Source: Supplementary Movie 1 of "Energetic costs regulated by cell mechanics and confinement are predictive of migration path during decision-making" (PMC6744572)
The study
The authors mould Y-shaped microtracks into 3D type I collagen gel (3.0 mg/ml), seed them with MDA-MB-231 human breast adenocarcinoma cells, and film the cells as they meet a fork. They ask how track width, cell stiffness, matrix stiffness and cellular energy use relate to migration.

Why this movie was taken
It belongs to the basic description of migration at the fork; no drug or knockdown is mentioned for it. Phase-contrast time-lapse, with no fluorescent marker. A feeder track nominally 15 µm wide (bottom of the frame) splits into two branches nominally 12 µm and 7 µm wide (upper left and upper right); the paper does not say which side is which. The surrounding material is collagen gel. Single panel, 10 frames, one every 20 min according to the methods; the printed clock (h:min) runs from 00:00 to 03:00. Scale bar 20 µm.

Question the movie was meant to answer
How does a cell in the feeder track behave at the fork, and which path, if any, does it take?

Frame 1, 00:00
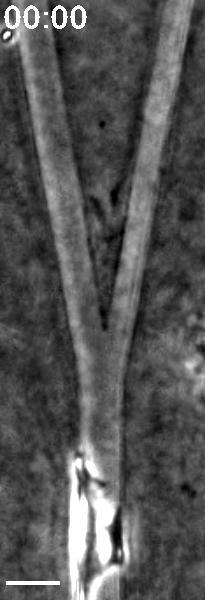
An MDA-MB-231 breast cancer cell is entering a ready-made tunnel in type I collagen, so it can advance without first digesting or prying open a path through the fibres. From other work, such cells move along tracks by actin-driven protrusion at the front, traction or pressure against the walls, and actomyosin contraction that brings up the rear. The nucleus, the largest and stiffest organelle, usually makes a narrow passage costly to enter. The fork therefore poses a choice: both branches are narrower than the feeder, and the cell must deform more to enter the 7 µm one than the 12 µm one. The left branch looks somewhat wider, so it is probably the 12 µm path.

For now the cell has not sampled either branch. Its thick, refractile body spans the feeder and already leads along one wall: a tapered front on the left wall ends about 45–50 µm short of the collagen wedge, while a shorter dark point on the right wall lies almost 20 µm further back. Both branches are empty. The cell's bright edge bulges past the line of the left wall, so it may be pushing the collagen outward, though the phase halo exaggerates its outline. At the rear, a concave margin is in view beside the right wall, but bright material continues down the left wall out of view; it could be the cell's own trailing end or a second cell. A single frame cannot show direction, but the tapered end suggests polarization toward the fork.

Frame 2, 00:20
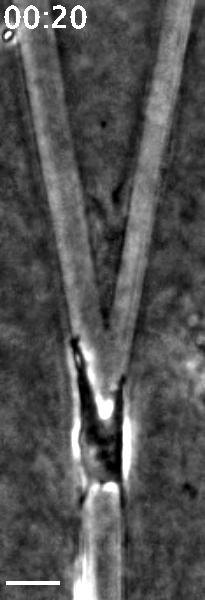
The cell has advanced to the mouth of the fork and is extending along both side walls at once. Its front moved about 40 µm in 20 min (roughly 2 µm/min), and its rear has also come up, so the whole body translocated rather than just stretching. The front is now two-pronged: a longer arm along the left wall reaches nearly to the level of the wedge, a shorter one follows the right wall, and the cell edge between them is concave. This shape suggests wall-anchored, probably actin-driven protrusions with membrane under tension between them. Neither arm is clearly inside a branch, so the left lead is not yet a choice.

The body has turned from refractile to mostly dark, consistent with spreading against the walls. Short points trail along the walls at the rear, probably adhesions still releasing. The vacated feeder looks straight again, so any earlier wall bulge was largely elastic. Bright material below may be a second cell.

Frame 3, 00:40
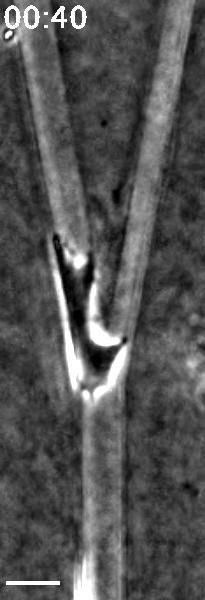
The cell now probes both branches but has invested mostly in the left, probably wider, one. Its left front advanced nearly 40 µm, keeping its earlier pace of about 2 µm/min, and now spans that branch, with a short prong along each wall and a concave edge between them. The right arm gained only about 15 µm and stops as a small point on the outer wall at the mouth of the other branch. The earlier left lead has therefore grown into a strong bias, though the attached right arm means the choice is not final.

The rear has also come up by roughly 30 µm and detached from the right feeder wall. Its edge now curves from the right tip down to a blunt tail near the left wall, a shape suggesting contractile tension held by the remaining attachments. Much of the cell body still sits at the junction; the nucleus cannot be resolved, so whether it has entered the branch is unknown.

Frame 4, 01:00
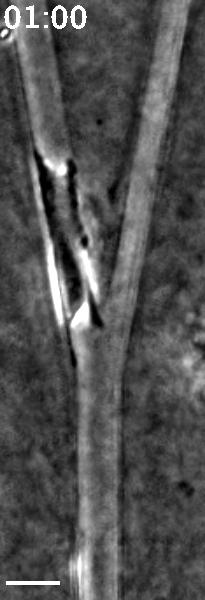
The cell has resolved its competing protrusions in favour of the left, probably wider, branch. The right arm has let go of the outer wall, leaving only a short dark point at the base of the wedge, and the right branch is empty. Its brief contact now reads as a probe that lost out, probably because adhesion and actin assembly in the left arm outweighed it. Release followed by contractile recoil is likely, but a 20 min gap hides the order.

The left front advanced about 30 µm (roughly 1.5 µm/min), slightly slower than before, still with a prong on each wall and a concave edge between. The rear body rose about 25 µm, so the cell kept its length: retraction is nearly matching protrusion. Thin tails still cling at the junction, the longest on the left feeder wall, so rear release is incomplete. The nucleus remains unresolved, but with most of the body inside the branch, it has probably entered. The bright material below has not advanced, giving no sign of a following cell.

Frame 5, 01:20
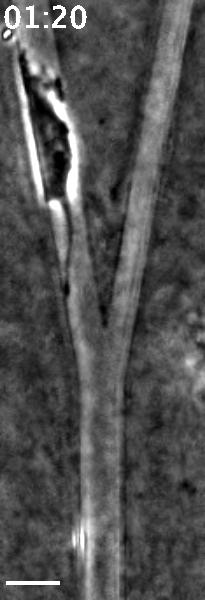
The cell has committed to the left branch and now brings up its rear faster than it extends its front. The leading prong advanced about 35–40 µm (nearly 2 µm/min, so the earlier slowing did not persist), while the blunt rear of the body moved about 45–50 µm, leaving the junction. The body is therefore shorter, by roughly 10 µm, and its stronger bright rim suggests it is thicker and pressed against both walls. Actomyosin contraction after rear adhesions released would explain this, though myosin is not visible here.

The arm at the wedge is gone, and a single thin tail about 35 µm long runs back to the left wall, ending in a small knob. The left-wall tail seen at 01:00 ended about 26 µm further back, so if this is the same tail its tip has come forward too: it is probably a retraction fibre being drawn along the wall, with adhesions that slip or renew, rather than one held by a fixed anchor. The front is uneven, with small bright knobs between the wall prongs that could be ruffles or blebs. The right wall may bow slightly outward, but the halo makes this uncertain. With the whole body inside the branch, the nucleus must have entered too. The bright material in the feeder now sits about 10 µm nearer the fork, so a following cell is again possible.

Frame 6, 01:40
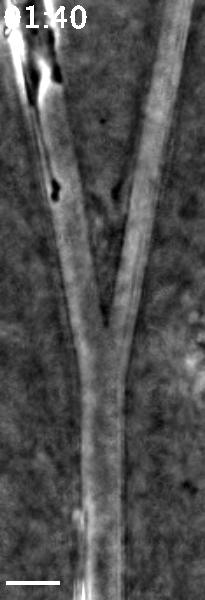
The cell keeps travelling up the left branch without turning back, and its front has passed out of view. Its rear advanced about 35 µm (nearly 2 µm/min), slower than the previous rear surge but close to the pace the front had kept, so full confinement in this branch has not visibly stalled it.

The rear is now split between the walls: a tapered left side, a short stub on the right and a concave edge between, suggesting contractile tension against remaining wall adhesions. The right stub sits almost where a front prong gripped at 01:20, so the cell may be advancing past a fixed adhesion. The thin left tail behaves differently: it is still 30–35 µm long, and its knobbed tip has moved up by about as much as the body, so it keeps following the cell rather than holding it back.

The vacated branch looks straight, with no obvious lasting widening. Beside the left feeder wall, the small bright patch has moved roughly another 9 µm toward the fork while growing fainter and separating from the bright material at the feeder's entrance. That slow, steady step, near 0.5 µm/min, could be a protrusion tip or a floating fragment; no cell body spans the feeder behind it.

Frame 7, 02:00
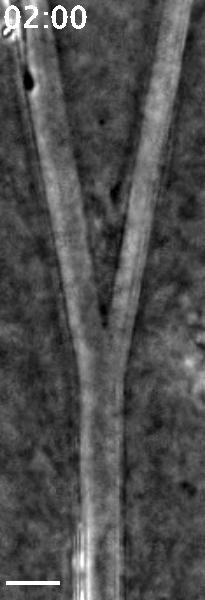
The cell has now pulled its main body out of view up the left branch, still without any sign of reversal. The last tapered rear edge was about 39 µm below the view edge at 01:40, so the rear averaged at least about 2 µm/min. A bright fringe on the left wall at the view edge suggests the body is only just beyond it, so its true pace was probably near that minimum. Confinement has still not visibly slowed it.

Only the knobbed tail remains clearly in view, gliding along the left wall. Its tip advanced about 40 µm, much as the body did, which supports a tail that is towed rather than fixed to the collagen; it probably remains joined to the cell, though the link is too thin to confirm. The right stub has also gone, so that wall contact was released or carried forward.

The vacated branch is straight and near its earlier width, so any wall displacement was mostly elastic. In the feeder, the small detached patch has disappeared instead of continuing toward the fork. Bright streaks now rise along the left wall from the entrance but end roughly 10 µm short of where the patch had been. They could be a following cell's edge, but no body fills the track.

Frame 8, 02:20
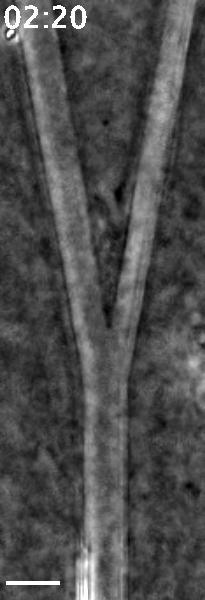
The cell has now completely left the visible part of the left branch: the knobbed tail, the last piece of it in view, has gone too. Its tip lay about 30 µm below the view edge at 02:00, so if the cell towed it out, it moved at 1.5 µm/min or more, compatible with the body's earlier pace. Detachment or collapse of the tail out of sight of the body cannot be excluded, but no fragment remains along the track.

With both branches empty, the left still looks modestly wider, supporting its identification as the 12 µm path, although the difference appears smaller than the nominal widths suggest. The collagen walls remain straight, with no sign of lasting remodelling at this resolution.

In the feeder, the bright material has withdrawn by roughly 8–10 µm instead of advancing. This weakens the idea of a cell following steadily, though a probing edge that extended and retracted would look similar.

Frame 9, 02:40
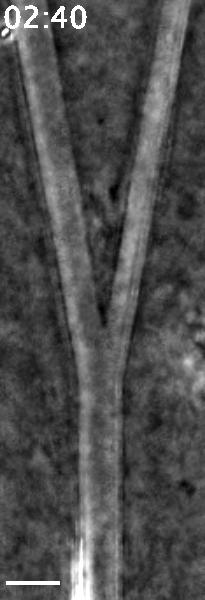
No cell occupies the fork or either branch, and the first cell has not come back down the left branch. It could have covered about 40 µm in 20 min at its earlier pace, so its absence fits continued forward migration, though what it does out of view is unknown. The collagen walls stay straight and the branches keep their widths, so its passage still shows no lasting remodelling; the slight sideways shift of the whole field is drift, not wall movement.

The only change is at the feeder's entrance, where the bright material along the left wall has advanced again by roughly 9 µm, regaining what it lost by 02:20. This back-and-forth fits a second cell probing along the wall with a protrusion that extends and retracts, which strengthens that possibility a little. The net pace, about 0.5 µm/min, is far below the first cell's, and no body spans the track, so a halo from a cell or debris below remains possible.

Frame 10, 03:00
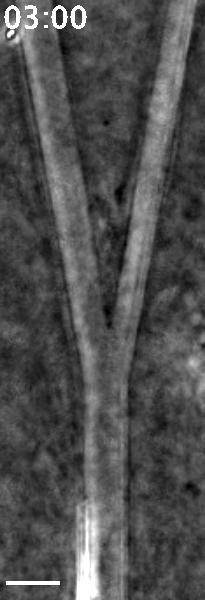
The first cell has not returned, so over 3 h its one visible decision stands: it probed both mouths, let go of the right wall and moved its whole body up the left, probably wider, branch. Both branches remain empty and straight.

At the feeder's entrance, the bright material along the left wall has advanced another 6–10 µm toward the fork, its second consecutive gain, and is now broader and blunt-ended. It straddles the wall line much as the first cell's refractile edge did at 00:00. A second cell pushing a wall-guided protrusion upward is therefore more likely than before, but the rest of the track beside it is clear and its streaks could be phase halo from something out of view, so it remains unproven.

This route fits the idea that cells favour the path needing less deformation and probably less energy. One cell cannot establish a preference, however, and neither stiffness nor energy use is measured here.

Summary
An MDA-MB-231 cell in a ready-made collagen tunnel can advance without cutting a path, probably by wall-anchored actin protrusion and actomyosin retraction of its rear, though neither is labelled here. At 00:00 the cell pointed toward the fork, leading on the left wall with a shorter point on the right. By 00:20 it had reached the mouth, extending one arm along each side wall. At 00:40 its left arm spanned the left branch, while the right arm ended as a point at the other mouth. By 01:00 that arm had released, and by 01:20 the whole body was inside the left branch, shortened by faster rear retraction. The cell then moved up at about 2 µm/min with a knobbed tail behind it. Its body had left view by 02:00 and its tail by 02:20, and it had not returned by 03:00. The vacated walls kept their positions. Beside the left feeder wall, a small bright patch moved toward the fork until 01:40 and vanished by 02:00; streaks below it withdrew, then advanced up to 03:00. They may be a second cell's edge, but no second body is seen.

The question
The cell contacted both sides of the fork, dropped the right contact and took the left branch without reversing. The frames from 00:20 to 01:20 show this, with 00:40 showing the competing arms and 01:40 the committed cell. The movie clearly answers which way this cell went. The left branch measures about 12 µm and the right nearer 9–10 µm than 7 µm; the paper's description of this movie says the cell enters the 12 µm branch, so it took the wider path. The cause is not answered. One cell cannot separate width preference from chance or from its early left-wall lead, already present at 00:00, and energy use and stiffness were not measured. Another movie of the paper shows that the choice is not fixed by width: a cell there also probes both sides but ends in the narrower branch.

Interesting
First, the front advances as wall-hugging prongs with a concave edge between them, and the wall already favoured at 00:00 leads into the chosen branch. Wall adhesion might therefore bias the choice alongside width. In endothelial cells on branched networks, competing arms extend and retract in seesaw fashion until one wins (PMC12757058); here only one release is seen. The shape is clear; its role is a guess. Test: score the initial leading wall in many cells, use equal-width forks, and image actin and paxillin.

Second, entering the 12 µm branch did not visibly slow the cell, which kept roughly 1.5–2 µm/min and went from the mouth to fully inside in about 60 min. The cell that took the narrower branch in the other movie entered, backed out and re-entered, needing about 120 min. Yet tighter confinement need not mean slower travel: in straight collagen tracks these cells moved faster as width fell from 20 to 5 µm (PMC10729874). The cost may therefore lie in entry rather than travel, which two cells cannot prove. Test: label the nucleus, track beads in the gel and stiffen the collagen, timing entry separately from travel.

Third, the knobbed tail moved up with the body: its tip advanced about 26, 36 and 40 µm in successive intervals from 01:00 to 02:00, so it was probably towed rather than left anchored. It may be a retraction fibre with weak or sliding adhesions. I am fairly sure it moved, less sure of how it was joined, because its link to the body is faint. Test: faster imaging with membrane and integrin labels.

